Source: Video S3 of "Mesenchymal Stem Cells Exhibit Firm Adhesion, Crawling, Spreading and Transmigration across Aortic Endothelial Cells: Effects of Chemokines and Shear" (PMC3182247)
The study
The authors place mouse bone-marrow mesenchymal stem cells (MSCs) on a cultured layer of mouse aortic endothelial cells (MAECs) and test how chemokines and fluid shear affect the interaction between the two cell types.

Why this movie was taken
It is the chemokine-treated condition of the flow assay. MAECs were grown to confluence in a microslide, stimulated with TNFα (100 ng/ml, 16 h), then given a chemokine. The caption says CXCL16, but the text and a figure taken from this video say CXCL9 (100 ng/ml, 30 min), so which one is unsure. MSCs were added and left 10 min without flow; serum-free medium was then perfused at 0.1 Pa for 2 h at 37°C. Single-panel phase contrast, no fluorescent marker. At the start of flow MSCs are rounded and phase-bright on a background of endothelial cells. Images were recorded every 15 s; no clock is printed, the exact span of the file is not stated, and flow direction is not marked. Scale bar 200 µm.

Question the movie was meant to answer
What do the MSCs do on the chemokine-treated endothelial layer once flow is running, in position, shape and brightness?

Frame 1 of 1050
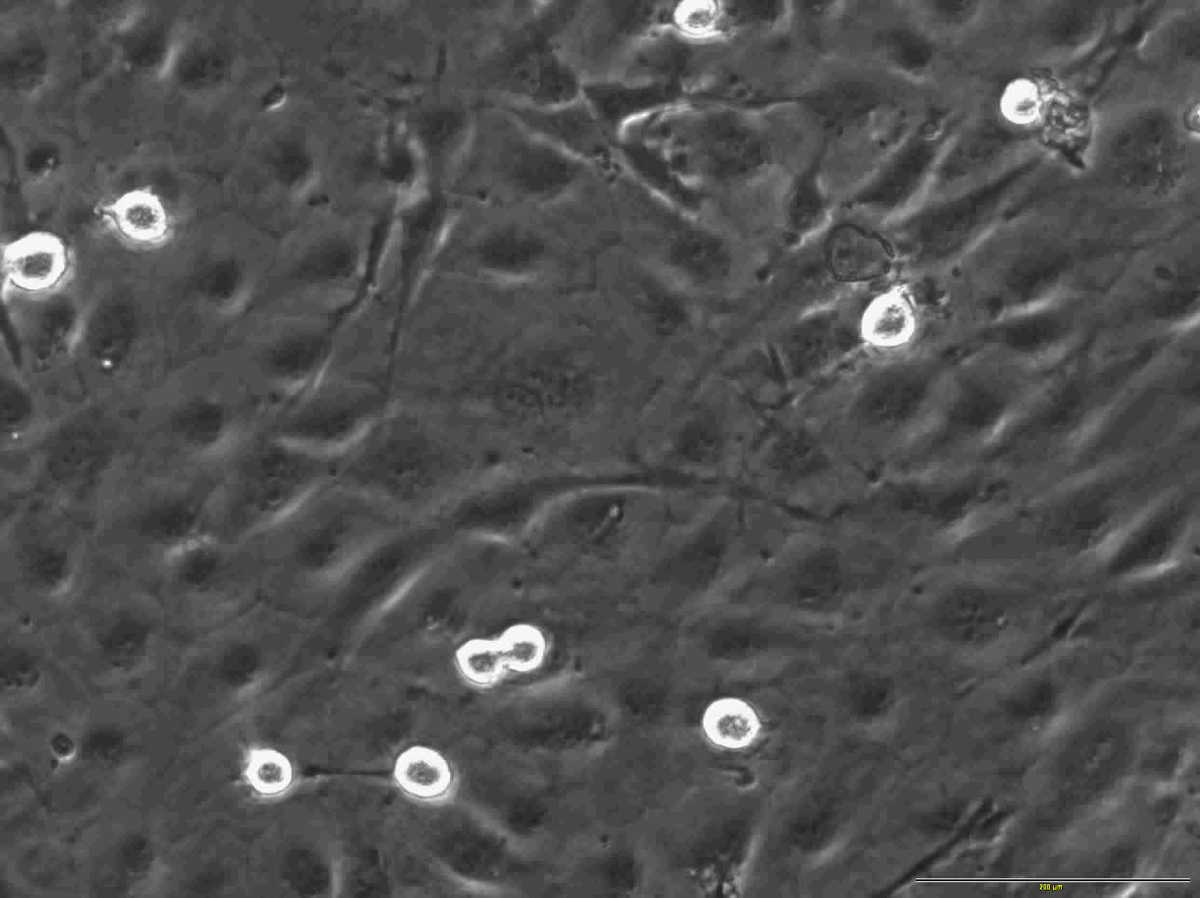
The system is a model vessel wall: a confluent layer of aortic endothelial cells with mesenchymal stem cells (MSCs) settled on top. In other work, TNFα makes endothelium display adhesion molecules such as VCAM-1. Chemokine held at the endothelial surface can signal through receptors on an arriving cell (CXCR3 for CXCL9, CXCR6 for CXCL16); CXCL9 acting on CXCR3 promotes transendothelial migration of IL-1β-primed human MSCs [PMC6202827]. The experiment asks whether MSCs given 10 min to attach then hold, move, flatten or cross the layer under 0.1 Pa, a gentle, roughly venous shear.

For now the MSCs are at most loosely engaged. About ten sit scattered as compact, phase-bright bodies, so they are still thick and rounded, with cortical tension outweighing spreading. A few have small projections at their edges, possibly first contacts with the endothelium. Two are pressed together, either a clump or a late division. A thin dark strand runs from another MSC almost to its neighbour, ending in a dark knob just short of that cell's rim; it could be a membrane tether or an underlying endothelial process. The endothelial cells are flat and phase-dark, with visible nuclei, and some are spindle-shaped without one shared alignment across the layer. A single frame cannot show how firmly any MSC is bound; resistance to flow and loss of brightness will test that.

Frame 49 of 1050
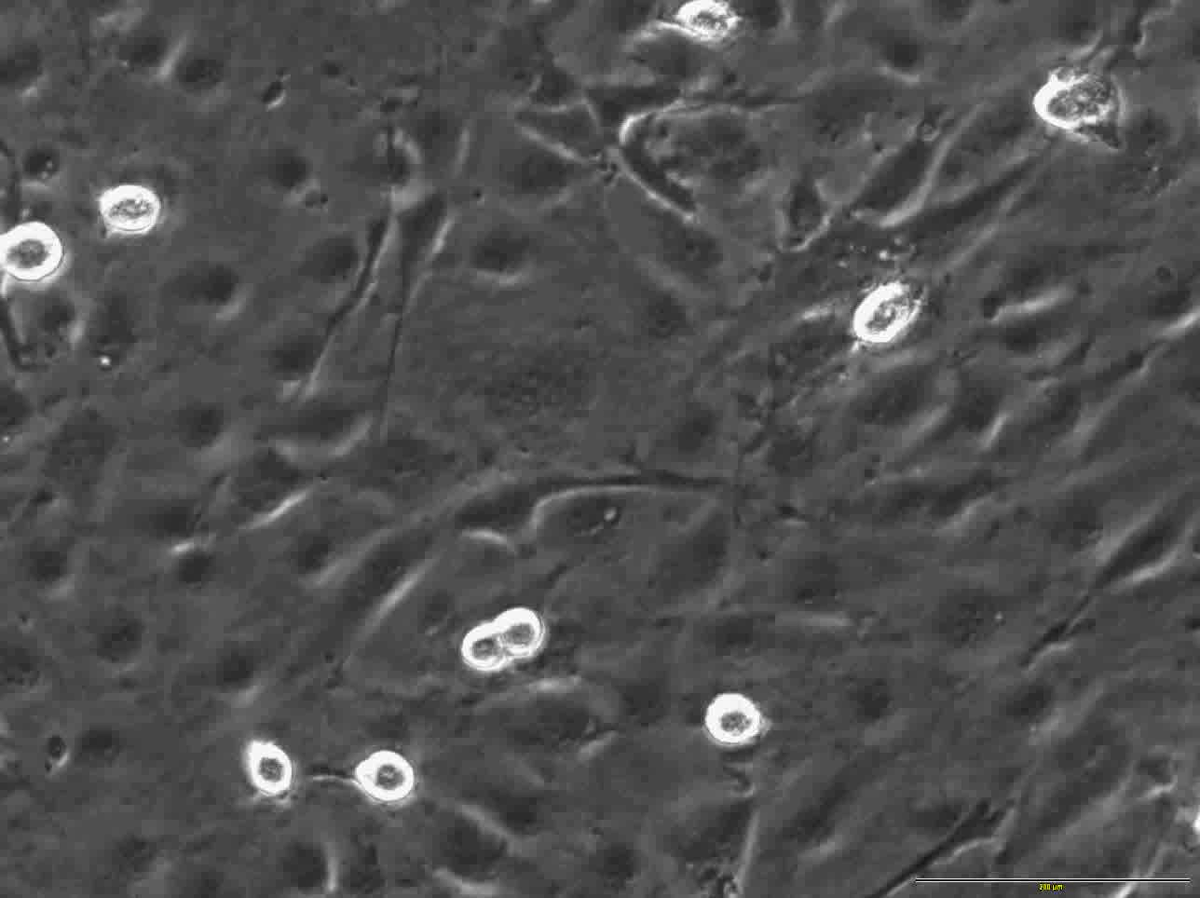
The MSCs are holding to the endothelium but have not spread: most stay thick and bright within about a cell diameter of where they began, so their bonds are resisting flow, if it has started. Adhesion has begun to reshape a few. The MSC at the upper margin is wider and dimmer, the one beside the debris has become oval, and the one next to the granular body has moved onto or merged with it.

The MSC that carries the strand moves most, going about 25 µm away from its neighbour and then about 55 µm back. The strand lengthens and shortens with it and now meets a pointed tip, which favours a real mechanical link. Its far end, however, stays fixed about 10 µm short of the neighbour's rim, so it is probably stuck to the endothelium rather than to that cell. Steady drag would not reverse a cell like this. Each image is held for two or three frames, so at 15 s per image a frame is worth about 6 s, and the return runs at about 15 µm/min. That is fast for mesenchymal crawling, so a contracting tether reeling in a loosely held cell is my guess.

The doublet remains joined. A pale body only partly visible at the field edge has left view; whether it was an MSC cannot be told.

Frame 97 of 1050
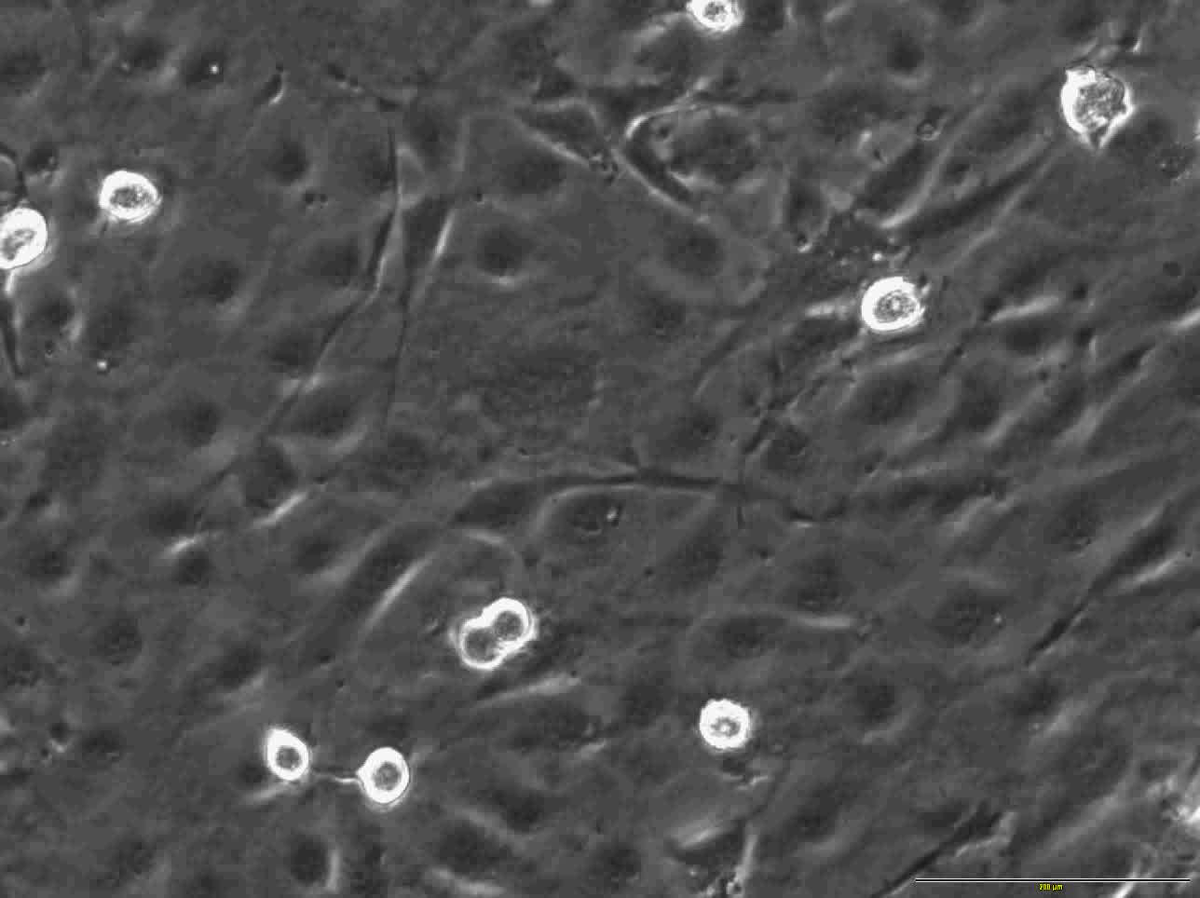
The MSCs keep their hold on the endothelium, but none shows sustained flattening. They shift by roughly 5 to 20 µm in different directions over about 5 min, as expected from active probing or movement of the cells beneath rather than drag from a steady flow. The early reshaping I described looks reversible: the MSC by the debris has gone from oval back to nearly round, and the one at the upper margin is compact and bright again, though partly out of view. Contractile cortex probably still outcompetes new adhesions.

In the pair near the doublet, the strand-bearing MSC now barely moves, and its body bulges into the strand's base, suggesting tension. It is the other MSC that travels about 15 µm, coming up to the strand's anchored far end. Since that end does not shift with the approaching cell, the strand is probably not pulling it, and crawling explains the approach better. The doublet's cells press closer and their shared waist broadens, so they are not completing separation. The MSC at the granular body stays rounded and mottled, with a pointed protrusion.

At about 6 s per frame the whole file spans about 105 min, which fits the stated 2 h of flow.

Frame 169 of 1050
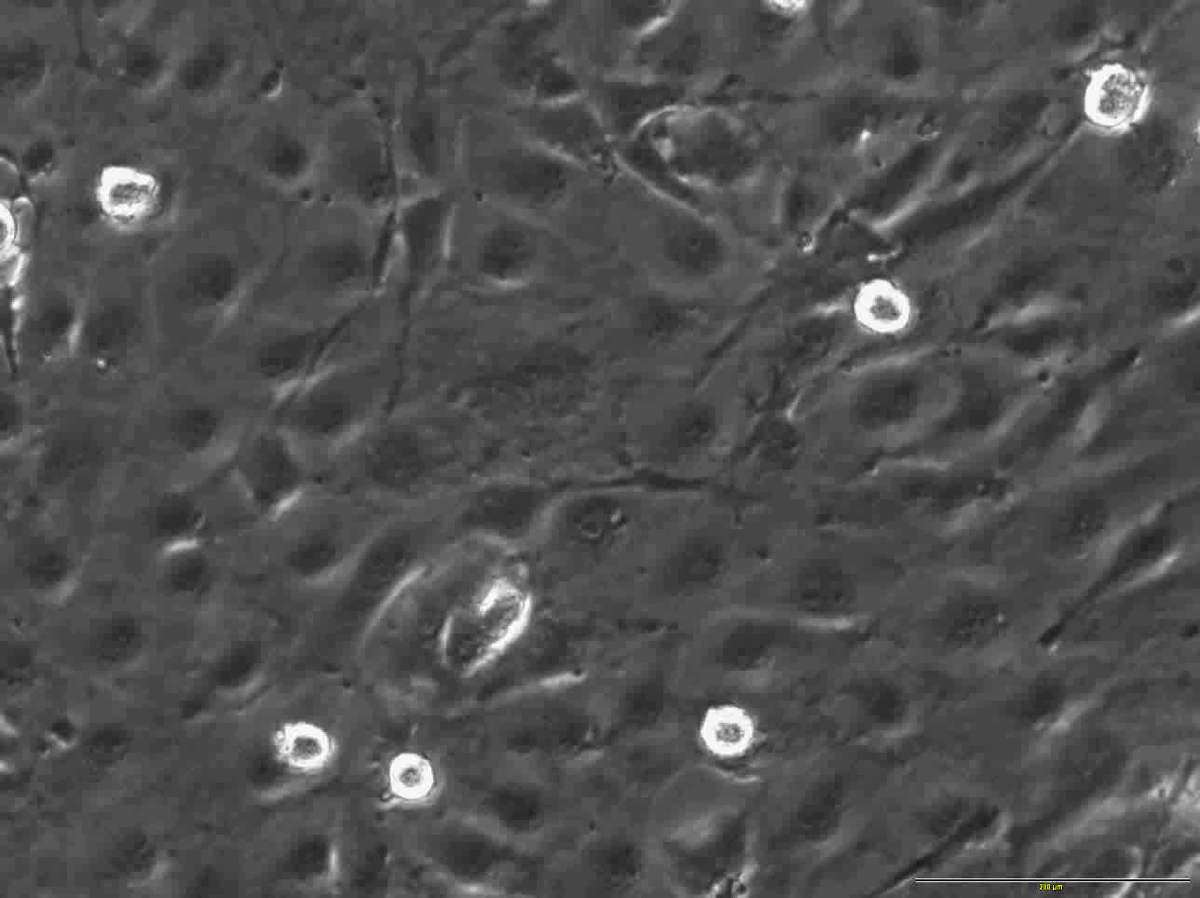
The first sustained spreading begins at the doublet. Its two cells lose their waist and much of their thick bright rim, the dimmer partner first, leaving one elongated, granular profile with a broken edge. Probably integrin-anchored, actin-driven protrusion is now overcoming cortical tension. The broad pale outline beside it grows clearer, perhaps a thin MSC lamella, but its curved border was already there and may be an endothelial edge, so crossing under the layer is unproven. Two daughter cells flattening after a late division also remain possible.

The strand-bearing MSC lets go of its anchor: the strand shrinks to a stub, then the cell jumps about 20 µm between two successive images and rounds up, as if a last attachment gave way. Its neighbour, now ruffled or blebbing on one side, keeps drifting toward it throughout, whether the strand is long or a stub, so it is probably crawling on its own.

The other MSCs remain bright and thick. The upper-margin cell shifts about 50 µm, more than half of it within a few frames, while the one at the opposite edge moves the other way, so drag alone does not explain these displacements.

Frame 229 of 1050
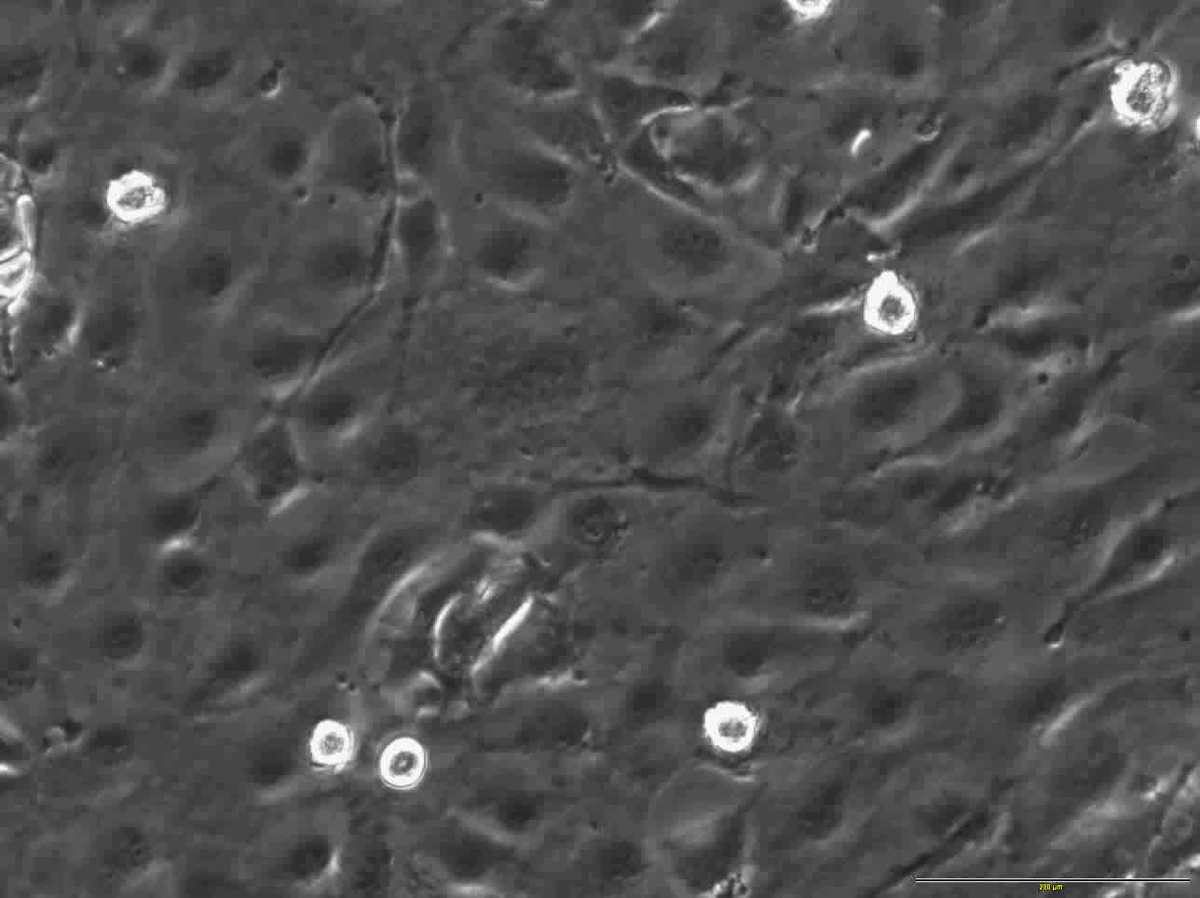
Spreading becomes the dominant state at the doublet. The bright rim of these cells breaks into two thin, roughly parallel streaks, and the central body flattens into granular texture. Dark, irregular protrusions form at the end nearest the neighbouring MSCs, and the pale outline becomes sharper and more structured. This supports a real MSC lamella, probably driven by actin and held by integrins. Whether it lies over, under or between endothelial cells is still unproven, since the streaks could be remaining thick folds or endothelial edges lifted around the cell.

The MSC at the field edge opposite the drifting margin cell probably flattens as well. Its thick rim thins to faint concentric arcs and its interior goes dark within about 3 min, without an obvious further slide out of the field, though most of it is outside. Just below it, across a dark boundary, a separate striated body thickens and brightens where elongated bright edges had run past the MSC. This may be a neighbouring cell of the layer being pushed up or rounding.

The others remain thick. The two nearest the doublet close gradually from about 80 to 50 µm, while one loses its small projections and becomes smoothly round. Another becomes teardrop-shaped late, probably pulled or extended toward adjacent debris. Several MSCs shift 5–20 µm in a shared direction, compatible with weak flow bias, but one moves against it.

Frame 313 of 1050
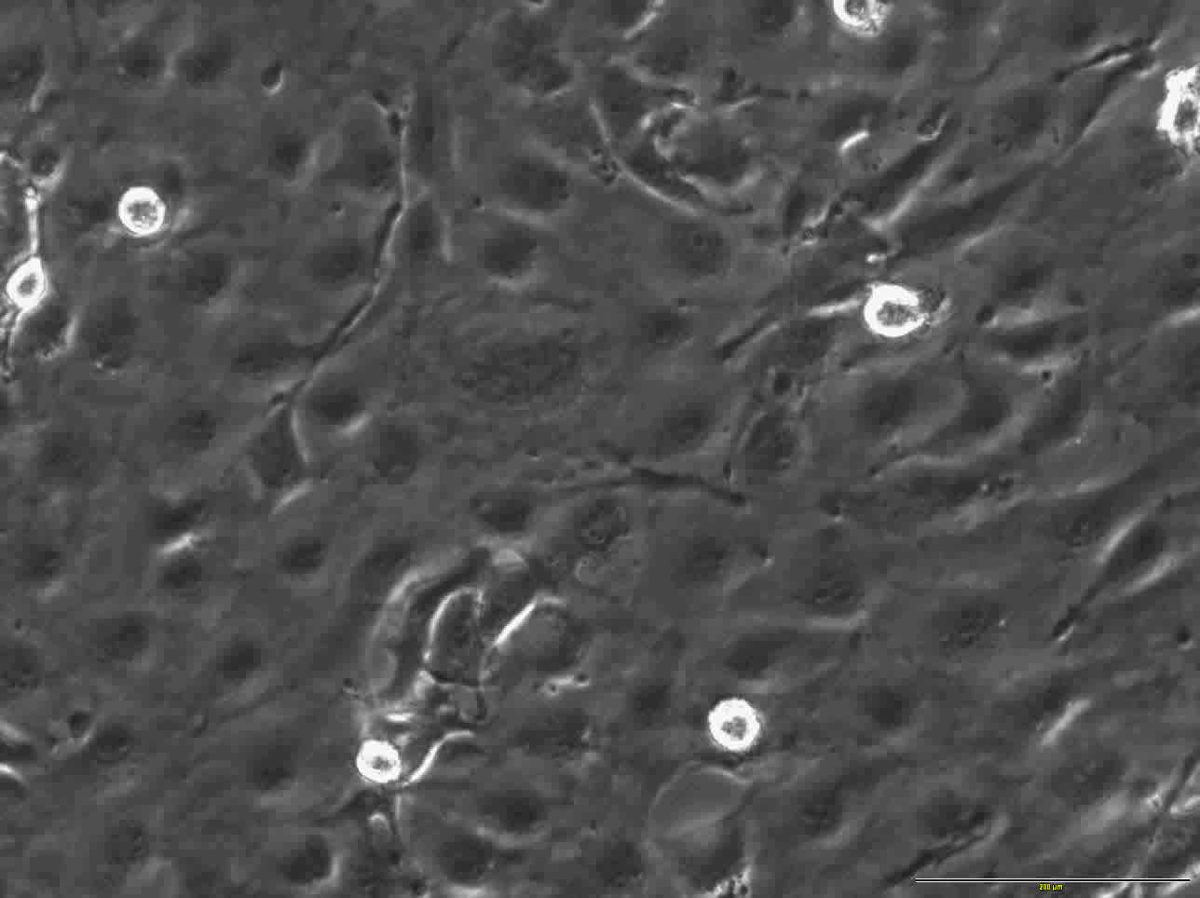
A second site of spreading or insertion opens beside the doublet. Of the two MSCs there, the one that had carried the strand becomes oval, its thick bright rim thins and its interior greys, until only a curved ridge remains. This takes about 50 frames (about 5 min), too gradual for simple detachment. Probably integrin- and actin-driven flattening is lowering the cell, perhaps beneath or between endothelial edges. The ridge resembles the doublet's persistent streaks, which slightly favours endothelial borders lifted around inserted cells, but phase contrast cannot prove depth.

Its neighbour stays thick while moving about 35 µm against that ridge, and fine processes appear below it. Proximity may help, through loosened junctions or local signals, but that is a guess.

The teardrop by the debris was transient: that MSC rounds, then extends a ruffled or blebbing protrusion on another side. At the field edge, the striated body below the darkened MSC draws up into a compact, bright teardrop hung between strands. A cell rounding up and leaving retraction fibres would look like this, so it is probably a cell of the layer rather than an arriving MSC. In other work, tumour cells that insert into endothelium make some endothelial cells round up [PMC4183660]. The upper-margin MSC drifts about 40 µm, while the lone lower MSC holds still.

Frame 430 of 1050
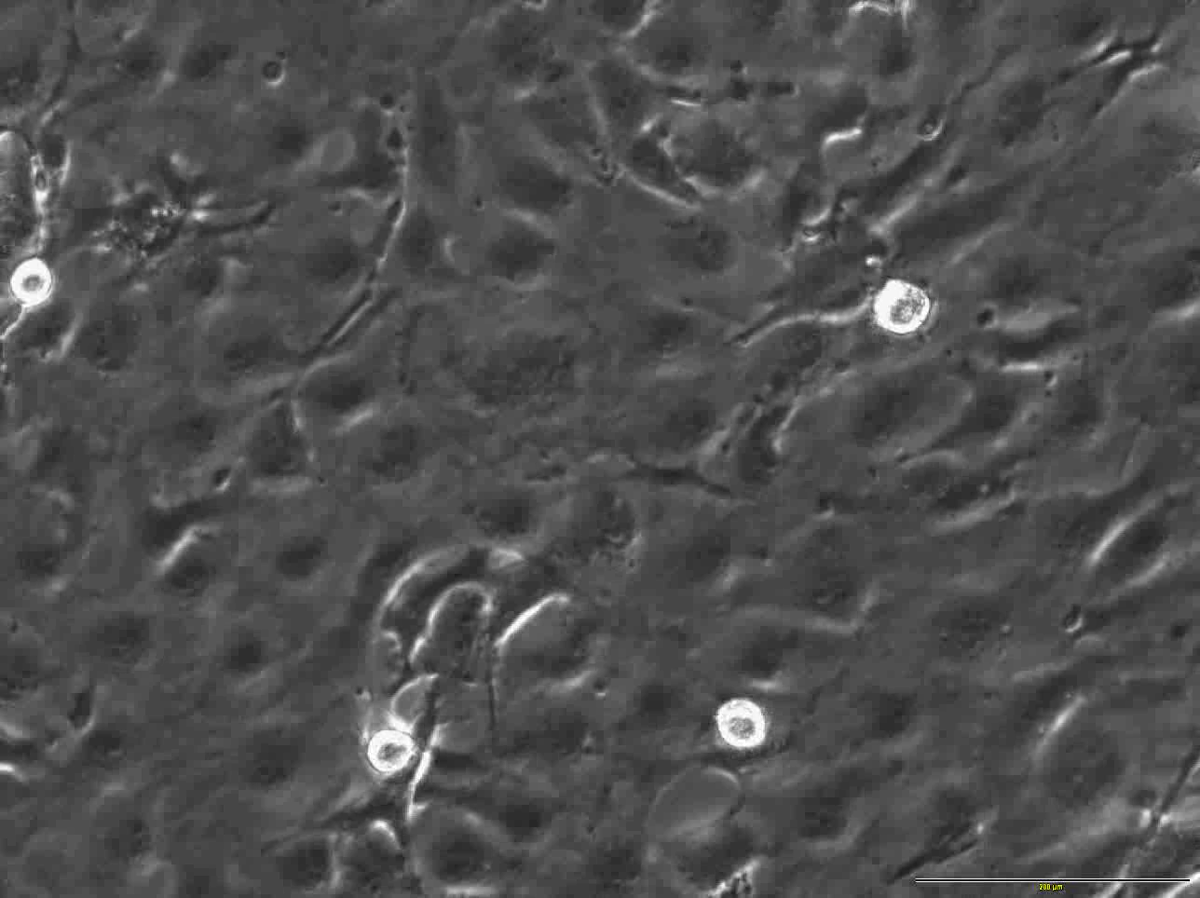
The clearest case yet of an MSC joining the endothelial layer occurs here: the rounded MSC nearest the teardrop-shaped edge cell sends out dark processes first, then loses its body height. The processes reach roughly 50-60 µm while part of its bright rim remains; the rim shrinks to a crescent and is gone about 60 frames (6 min) after dimming begins. A dark, granular, irregular cell stays in place, so this is not detachment. Actin-driven protrusion probably anchors through integrins before the body follows. Darkening could mean entry beneath endothelium or flattening on top; tumour cells that turn from phase-bright to dark on endothelium were shown to spread between endothelial cells, not under them [PMC4183660].

At the doublet, the curved ridges persist as the granular material between them smooths out, consistent with a settled, thin cell. The thick neighbour moves about 15 µm toward it. The MSC by the debris withdraws its protrusion and the lone lower MSC barely moves, so spreading remains cell-specific. The edge teardrop becomes fully round while a strand still ties it to the layer, continuing its rounding. The upper-margin MSC and the granular-body MSC leave view, fate unknown.

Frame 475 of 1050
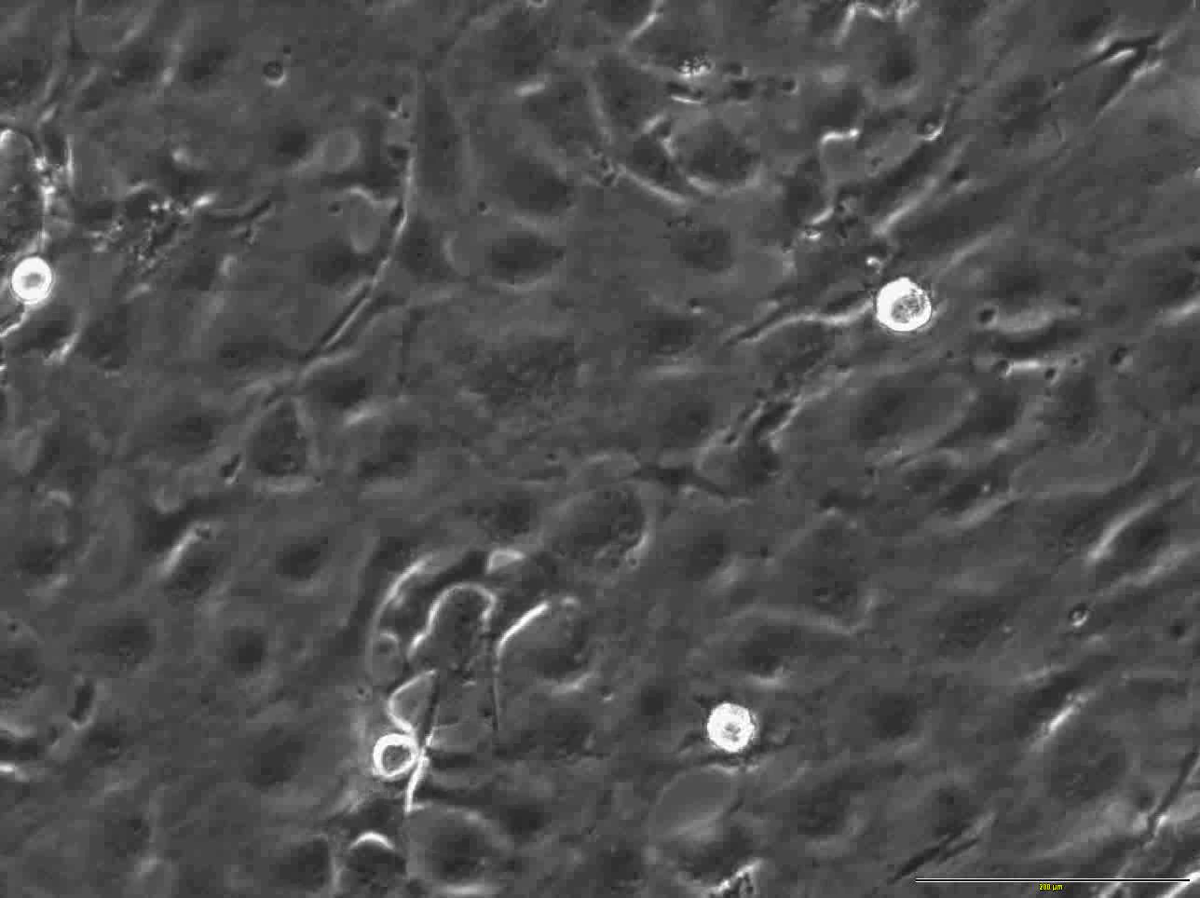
Two more MSCs now seem to be starting the transition, each at a different step. The thick neighbour of the doublet loses height almost in place: its interior greys and its rim thins from a broad halo to a narrow ring over about 45 frames (4-5 min). Its already-flattened partner dimmed in the same order, so it is probably next to flatten, against or under the same ridge.

The lone lower MSC, until now the most inert, becomes irregular in outline and puts out short dark processes from several sides, which extend, change and partly withdraw while the body shifts only 5-10 µm. Its body stays bright, so this is probably actin-driven probing before anchorage. Protrusion first matches the MSC that joined the layer earlier, but this one could still retract.

That earlier cell stays put and its granular texture smooths, as expected if it is settled. The doublet's ridges hold. The MSC by the debris and the rounded edge cell barely move, so both resist flow; for the edge cell, a strand to its old attachments may help hold it.

